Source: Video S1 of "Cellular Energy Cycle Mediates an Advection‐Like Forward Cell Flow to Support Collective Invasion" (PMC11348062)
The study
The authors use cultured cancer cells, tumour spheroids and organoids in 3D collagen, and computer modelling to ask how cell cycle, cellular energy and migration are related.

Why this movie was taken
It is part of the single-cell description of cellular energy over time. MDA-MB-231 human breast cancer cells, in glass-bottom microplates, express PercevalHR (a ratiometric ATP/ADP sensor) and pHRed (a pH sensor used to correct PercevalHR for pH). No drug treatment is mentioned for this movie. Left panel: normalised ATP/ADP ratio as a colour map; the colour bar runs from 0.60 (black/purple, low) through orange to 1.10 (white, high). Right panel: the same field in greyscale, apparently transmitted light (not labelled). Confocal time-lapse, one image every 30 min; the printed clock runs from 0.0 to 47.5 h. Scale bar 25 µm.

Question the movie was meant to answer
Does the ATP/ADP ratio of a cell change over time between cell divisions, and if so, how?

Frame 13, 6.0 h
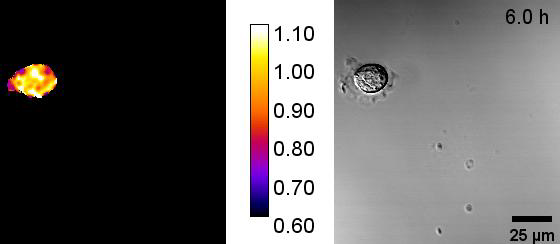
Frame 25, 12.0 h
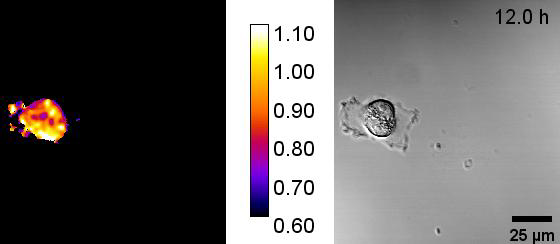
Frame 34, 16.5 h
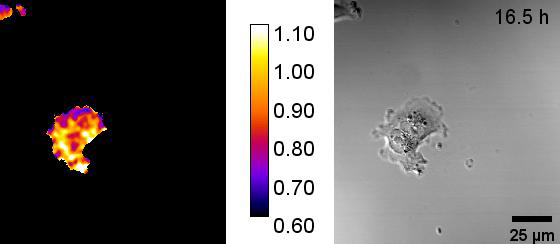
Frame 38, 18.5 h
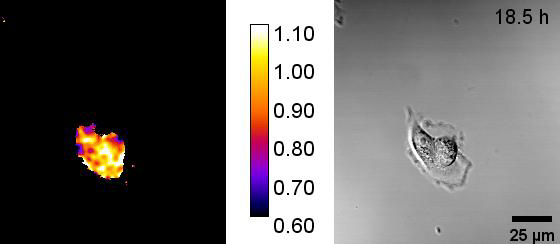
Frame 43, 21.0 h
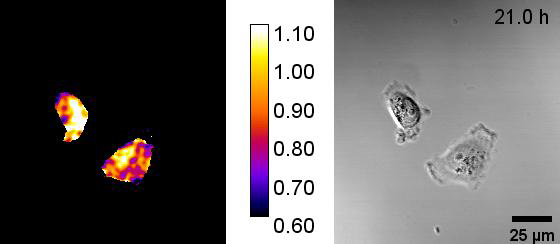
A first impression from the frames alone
ATP/ADP peaks around mitosis and falls after furrowing, in three divisions that are not simultaneous. Seen: the mother averages about 1.00 as a sphere, 0.98 as the furrow forms and 0.88 by 9.5 h. The first sister peaks near 1.03 and reads 0.99 while furrowing at 42.0 h, when her still-round sister reads 1.07. The later group falls to about 0.96. Established knowledge: the ratio reports balance, and PercevalHR is pH-sensitive. Inference: demand may drop in mitosis and resume at exit, supply may change, or mitotic pH may be under-corrected. The stagger argues against a field-wide artefact.

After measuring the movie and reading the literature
Energy signal peaks as cells round and divide
In all three divisions of this breast-cancer cell movie the ATP/ADP signal is highest in or near the rounded dividing cell and lower within about two hours, which is what the paper itself plots for 92 cells; how much of it comes merely from the cell rounding up could not be settled.

The cause of this peak cannot be tested here: the movie holds no raw pHRed, no control sensor, no cell height and no measure of supply or demand.

The observation itself stands, in 3 of 3 divisions of one family. Read back through the colour bar, the mother sits at 0.87-0.90 while spread, reaches 0.99 as a sphere, 0.97 at the furrow and 0.874 by 9.5 h. Her daughters reach about 1.02 and 1.05, and their group falls to about 0.95 within two hours. The first peak is about five times the interphase scatter. The second two are weaker, 0.03-0.09 above a baseline that has itself climbed to 0.96, and two interphase readings (0.994 and 0.999) equal the mother's peak. The two sisters divide only one frame apart; the 34 h between generations is the better argument against a whole-field shift.

This is the source paper's own result. Its abstract says energy peaks just before division, and Fig 1d (92 cells) and 1e (18 cells) plot the same peak and trough, with this movie as the example. Fig S1a's caption agrees; the figure itself would not open.

The reader's causes (demand, supply, pH) remain possible and unseparated. Published work does not settle it: L1210 cells keep ATP/ADP about stable in mitosis, and H1299 cells alkalinise before prophase and acidify during mitosis, a poor match to a signal that stays high in the sphere.

I tested cell shape as a rival. For the mother up to the furrow, ratio and area correlate at r = -0.96 (n = 17), but mitosis is part of that. In interphase the link is clear in 3 of 6 windows and absent in level in 3. One daughter, contracted 16-21 h before division, reads above her spread sibling in 12 of 12 frames. A line from that daughter alone predicts the mother's mitotic values within 0.032. But a line from the mother's own interphase leaves 0.07 of her roughly 0.10 rise unexplained, and the spread sibling's line leaves 0.095. Sister 2 is high while still spread. Eroded cores behave like whole cells, so it is not only a rim effect.

My reading (inference): mainly a cell-cycle rise as reported, with a shape part of unknown size and nature in some cells. Other work reports links between shape and this sensor, one with the opposite sign. I found no shape control in the passages searched. Comparing equally rounded interphase and mitotic cells in the authors' 92 traces, with raw pHRed, would decide it. The finding as submitted is ordinary: the paper already plots it.

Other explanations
1. Pure cell-cycle energetics (supply up, or demand down in mitosis and resumed at exit), about 0.3. For: Fig 1d-f; residuals above. PMC7536222 reports about 50% lower mitochondrial ATP synthesis in mitosis and infers lower consumption. Against: the same paper finds ATP/ADP about stable and ATP about 40% lower in mitotic L1210 cells. Supply and demand: untested here.
2. Pure optical or shape effect of rounding, about 0.07. For: r = -0.96 around the first division. Against: cores move as whole cells do, ratio barely depends on distance from the edge (rho -0.10 to +0.20, 10 frames), 3 of 6 interphase windows show no area link, sister 2 is high while spread. Cell height: untested.
3. Under-corrected pH, about 0.1. For: PercevalHR is pH-sensitive; correction is one linear fit from a 2-3 min NH4Cl pulse; H1299 cells alkalinise about 7 h before prophase, then acidify in mitosis. Against: pHRed correction was applied; the mother's ratio climbs over the last 2 h and stays high in the sphere, when pH would be falling. Needed test (raw pHRed) cannot be run.
4. Field drift, focus or bleaching, about 0.03 for the peaks. Against: peaks 34 h apart; siblings in one frame differ. Slow baseline drift is not excluded.

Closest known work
Nearest: PMC11348062 (source, opened): same cells, sensor and result, pooled in Fig 1d,e. What is left as new in the observation: nothing. Left over, unproven: the link between ratio and cell area inside this movie. 
PMC7536222 (Kang 2020, opened at passages): L1210 cells; ATP synthesis and ATP fall in mitosis, ATP/ADP about stable; different cell and method, no peak. 
PMC10281514 (2023, opened at passages): H1299 pH rises before prophase, falls in mitosis; confounder, no ATP. 
PMC10202939 (2023, opened at passages): PercevalHR; rounded-amoeboid cells have LOWER ATP/ADP than elongated cells in 3D, opposite in sign to the shape link here. 
PMC6744572 (2019, opened at passages): PercevalHR ratio rises with confinement, so a shape or mechanics link is known in kind.

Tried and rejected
Repeated frames: none. Rim-only effect: rejected, cores change too. Within-cell thickness gradient: weak. My earlier claim that most of the mother's swing is shape: narrowed, because it holds only for a line trained with the contracting sister; trained on the mother's own interphase +0.07 stays unexplained, on the spread sister +0.095. A pooled time-plus-area model (R2 0.60) left the mother's spheres 3-3.5 SD high. My claim that entry and exit retrace one area line: weakened, since frames 18-22 measure two daughters together. Display ceiling compresses sphere values, so it cannot create the peak. Searches found no closer paper; that absence is weak evidence.

